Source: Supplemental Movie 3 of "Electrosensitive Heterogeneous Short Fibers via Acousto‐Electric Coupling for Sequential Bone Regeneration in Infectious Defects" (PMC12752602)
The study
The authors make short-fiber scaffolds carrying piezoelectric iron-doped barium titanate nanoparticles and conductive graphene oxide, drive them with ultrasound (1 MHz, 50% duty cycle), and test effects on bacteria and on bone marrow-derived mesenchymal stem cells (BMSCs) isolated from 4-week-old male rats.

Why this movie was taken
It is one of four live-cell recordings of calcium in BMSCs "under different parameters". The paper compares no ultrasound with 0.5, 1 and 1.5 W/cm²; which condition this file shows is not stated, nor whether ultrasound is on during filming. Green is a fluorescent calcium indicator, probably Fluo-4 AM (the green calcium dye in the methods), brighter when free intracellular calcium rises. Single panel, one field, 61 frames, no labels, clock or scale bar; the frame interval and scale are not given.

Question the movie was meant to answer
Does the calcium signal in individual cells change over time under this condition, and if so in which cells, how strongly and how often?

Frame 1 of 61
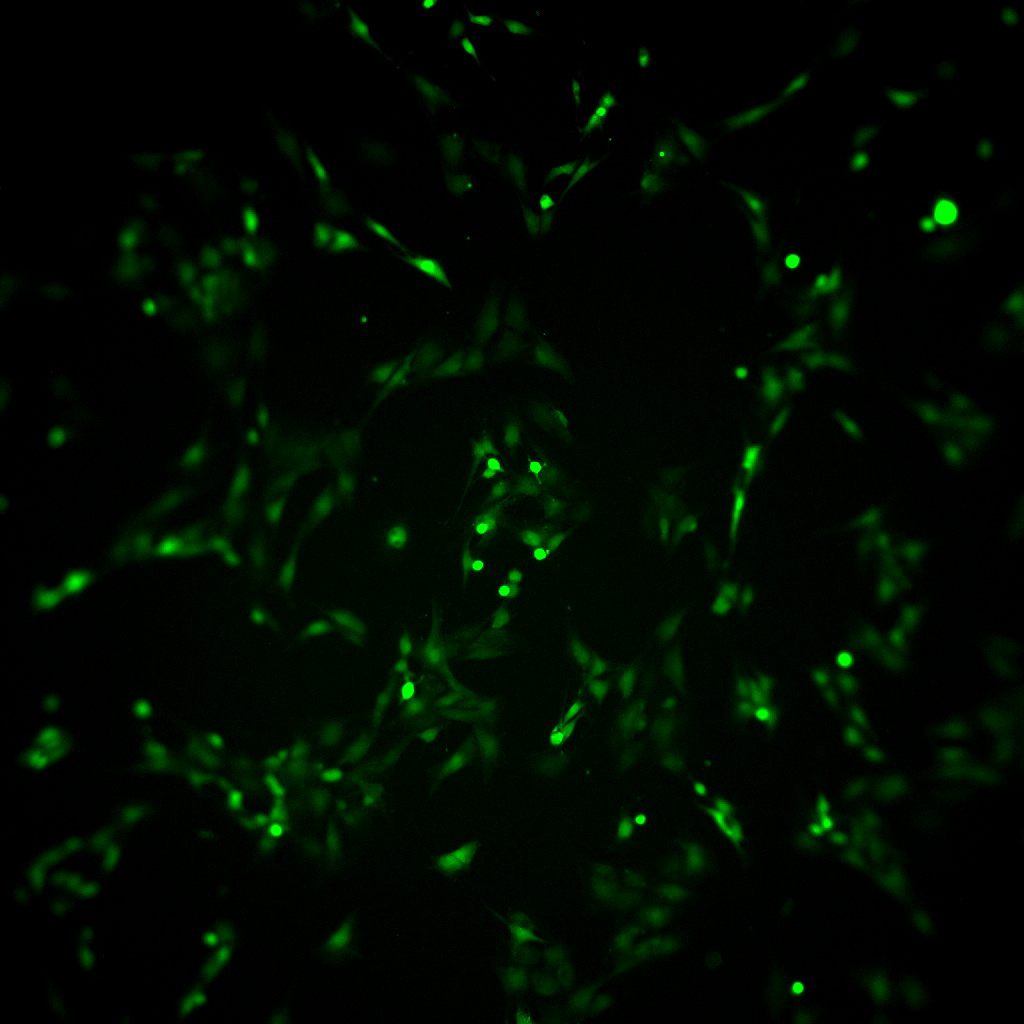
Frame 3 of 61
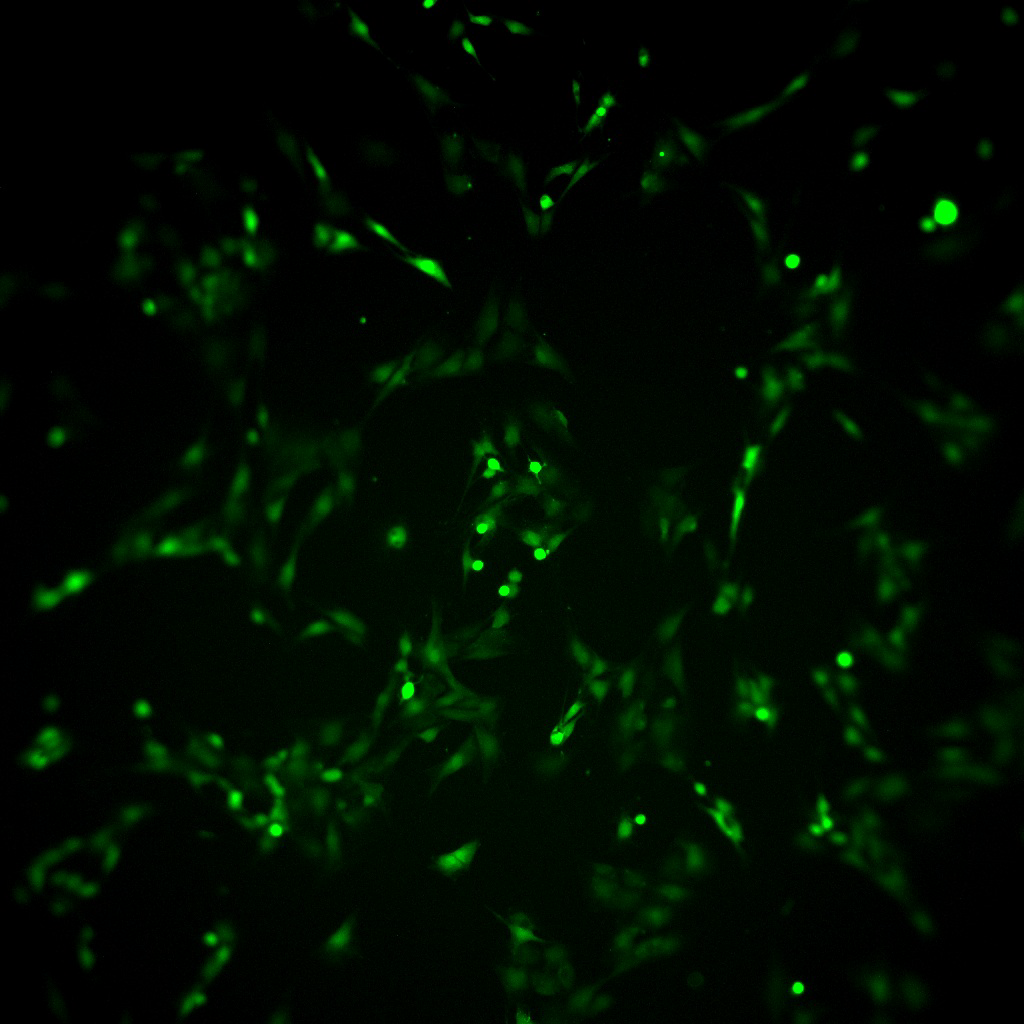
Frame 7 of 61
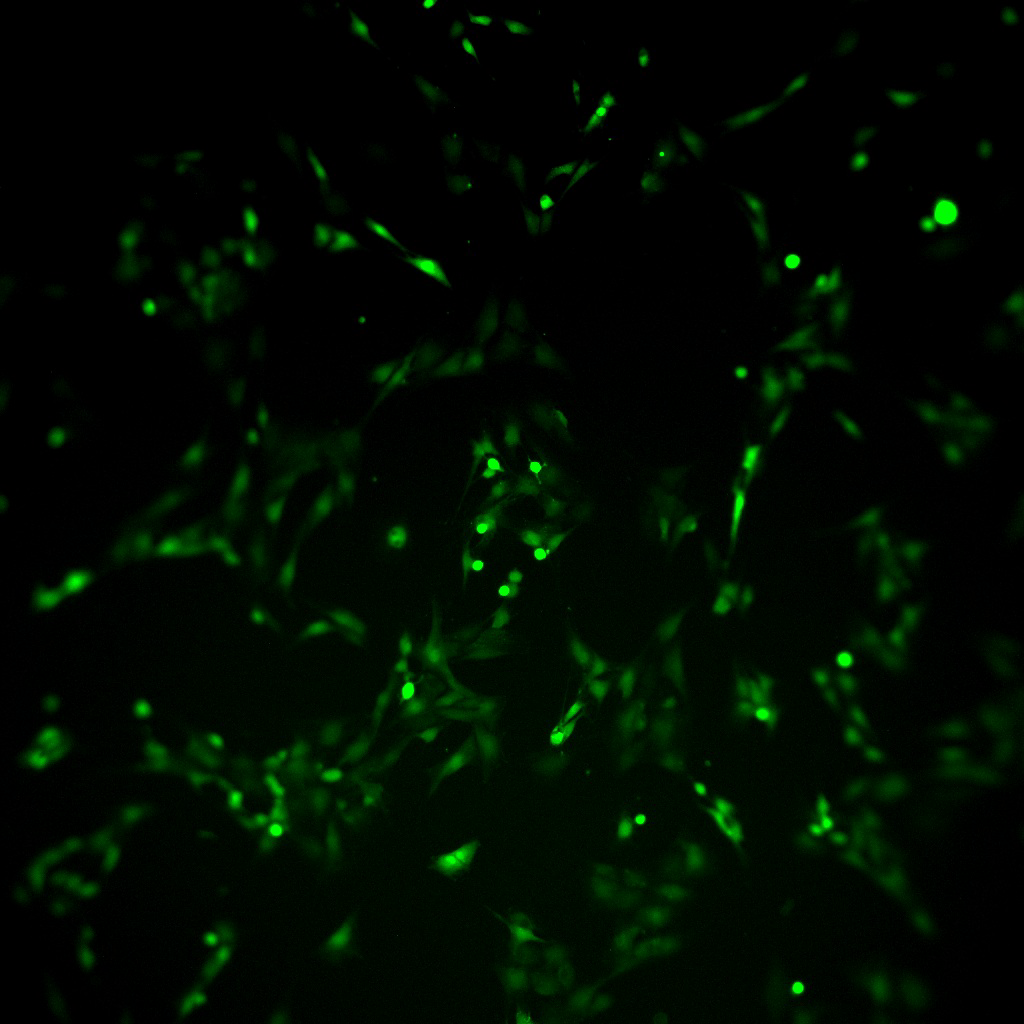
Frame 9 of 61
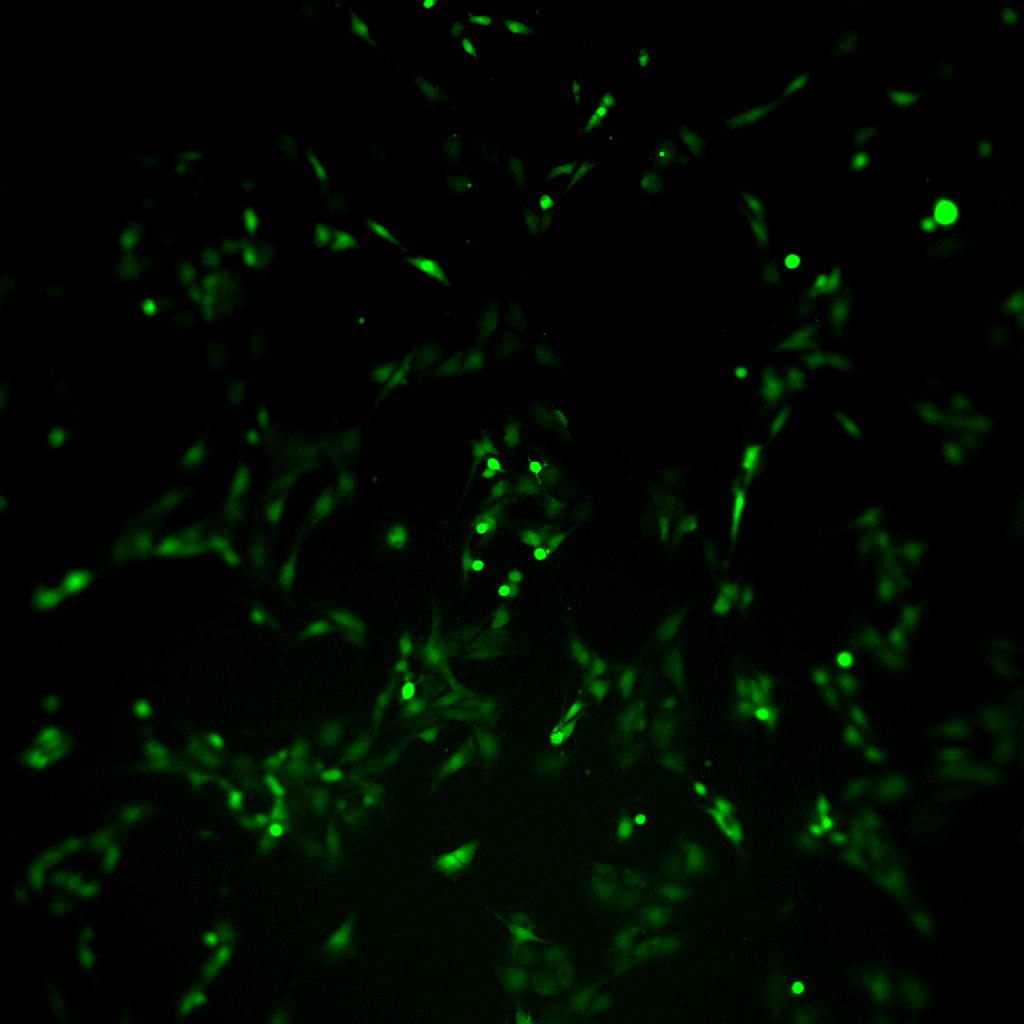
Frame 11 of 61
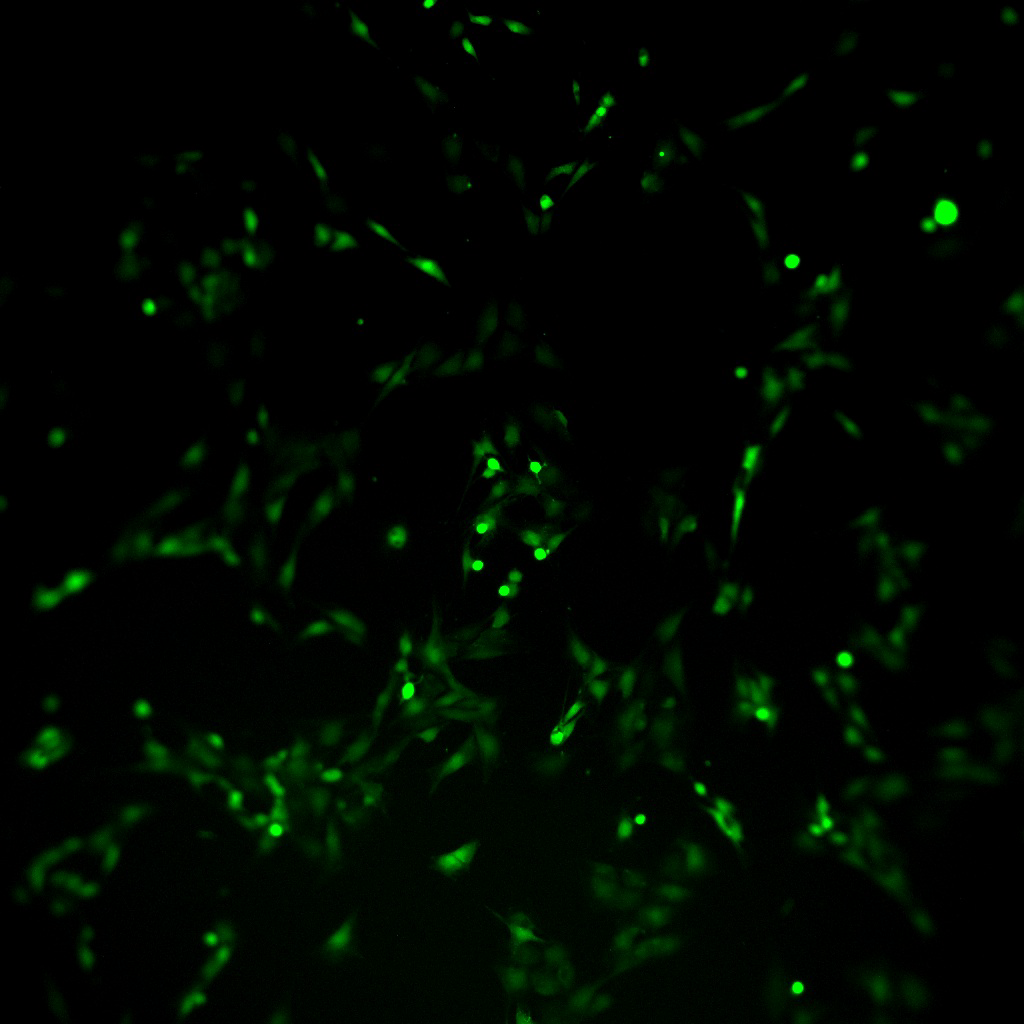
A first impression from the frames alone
Calcium activity is crowded at the start of the recording, then thins out without stopping. Seen and counted in the notes: about half of the roughly 30 active cells are already high or peak within the first seven of 61 frames, and the rest are scattered to the end. Established: ultrasound, medium exchange, handling and blue-light onset can all raise calcium, and response probability often falls after a common stimulus. Inference: the excess suggests a shared event at or just before filming, with each cell answering at its own delay. Several cells being high at frame 1 and only falling argues that the trigger came before the first frame. Shared illumination drift in the same period could inflate the count.

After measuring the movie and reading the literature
Calcium activity starts high, then fades
In one recording of rat bone-marrow stem cells, 23 of 253 measured cell regions had raised calcium during the first seven frames but only 8 did during the last seven; what happened before filming began, and whether ultrasound had any part in it, cannot be told from the file.

The tests that would establish a cause cannot be run: there is no baseline before frame 1, no marked ultrasound onset, no light-only control and only one field per movie. What follows is therefore a confirmed pattern with an unproven explanation.

The pattern is real in this movie. Of 253 measured regions, 45 are ever active; 23 are high during frames 1-7 and 8 during frames 55-61. On average 18 are high in frames 1-7 against 7.6 if each trace is shifted randomly in time, and none of 5,000 shuffles reached that. It also survives correction for picking the best window. The field background swings, but three ways of removing it agree, and raw early peaks stand 27-104 grey levels above later levels while the surrounding ring stays within 0-13. Bleaching is a poor fit, since dropping long-lasting regions leaves 10.4 against 3.6.

The pattern is narrower than "a burst of events". Seventeen regions are already high at frame 1 and only six first become high in frames 2-7. One onset count shows no significant excess (p about 0.2); another does, but half its rises start at frame 1 and frames 5-14 match chance. Frames 8-14 lose significance after detrending, and at the loosest threshold without detrending, occupancy climbs again late. What is secure is an early surplus of high cells.

A shared earlier event would explain this, at about even odds. Shared variation is strong over the whole film but weak after frame 14 (variance ratio 1.53, p=0.079), so the early decline is the main shared feature. Early cells are scattered with no spatial order, so nothing suggests a spreading wave. The chief rival is that activity in a field simply wanders: Movie 1 wanders just as strongly after frame 14 and in the other direction, rising as it goes. None of the three other movies repeats the early surplus robustly, and their conditions are unlabelled.

The paper cites these movies only for amplitude and frequency. Its average Fura-2 curves rise and then hold, in the control as well, which is a different shape. Figures 5 and 8 contain no calcium trace. The nearest published result is in chondrocytes, where peaks increase during ultrasound and subside afterwards with a few delayed ones; a subset of MSCs also oscillates unprompted. Little is left as new. The useful warning is that frequency or amplitude taken from such a film depends on which frames are averaged. A dark baseline and a marked ultrasound onset would decide the cause.

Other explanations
1. Slow wandering of spontaneous or cell-coupled activity in one field, with no starting event, about 35%. For: Movie 1 shows equally strong shared variation in f15-61 (ratio 3.73, p=0.006) with activity rising instead, so fields in this data set do wander without an early excess; 17 of 45 active ROIs have more than one peak; a subset of MSCs oscillates spontaneously; n is one field. Against: in the main movie f15-61 shows only weak shared variation (p=0.079), and the largest 7-frame window of the film is exactly the first.
2. Bleaching or focus change as the main cause, about 10%. For: some bright ROIs fall slowly all through (y224 x928, y455 x751). Against: the brightness-dependent gain term is -4% at f1, +1% near f30 and -3% at f61, so it does not fall through the film; dropping long-lasting ROIs leaves 10.4 against 3.6.
3. Background or illumination drift as the main cause, about 5%. For: the background peaks at f4 and falls to f21, and 7 of 14 loose rises start at f1. Against: raw single-cell changes of 27-104 grey over rings of 0-13, three background models.
4. Spreading wave: not supported.
Light onset alone: the other movies argue against it only if they were lit alike, which is not stated.

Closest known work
Nearest: PMC12021083 (opened), LIPUS on chondrocytes: asynchronous spontaneous oscillations without ultrasound, more peaks during it, then return towards baseline with a few delayed peaks. Same: scattered cells, subsiding activity with some late peaks. Differs: chondrocytes, stimulus window marked, control shown. Left as new: only that one unlabelled BMSC field shows an early high that subsides, without a demonstrated stimulus.
PMC7946898 (opened): MC3T3-E1, several Fluo-8 peaks during LIPUS and still present afterwards; stimulus marked.
PMC4642269 (opened): flow onset gives MSCs a transient within 10 s and later oscillations; different stimulus.
PMC4203723 (opened): only a subset of hMSCs oscillates spontaneously; supports rival 1.
PMC5597679 (opened): review; BM-MSCs release ATP, more under shear, and ATP sustains oscillations; a possible handling or coupling route.
PMC8248741 (opened): ATP gives transient or oscillatory calcium responses in osteoblasts.
One search for light-onset artefacts returned no close match.

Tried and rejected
Field mean or median as a calcium measure (background drift, clipping to black). Peak counting without detrending: it inflates film ends (first-window peaks also in Movies 4 and 1, last-window peaks in Movies 2 and 1), so I used occupancy and fast steps. Onset counting in a check was not significant in f2-8 (p about 0.2) and is reported as a negative. Without detrending at 12%/8 grey, main-movie occupancy rises again late (15.6 in f57-61 against a minimum of 9.1), so the thinning is clear only at stricter thresholds or after detrending. Wave and clustering tests negative. Duplicated frames and drift negative.

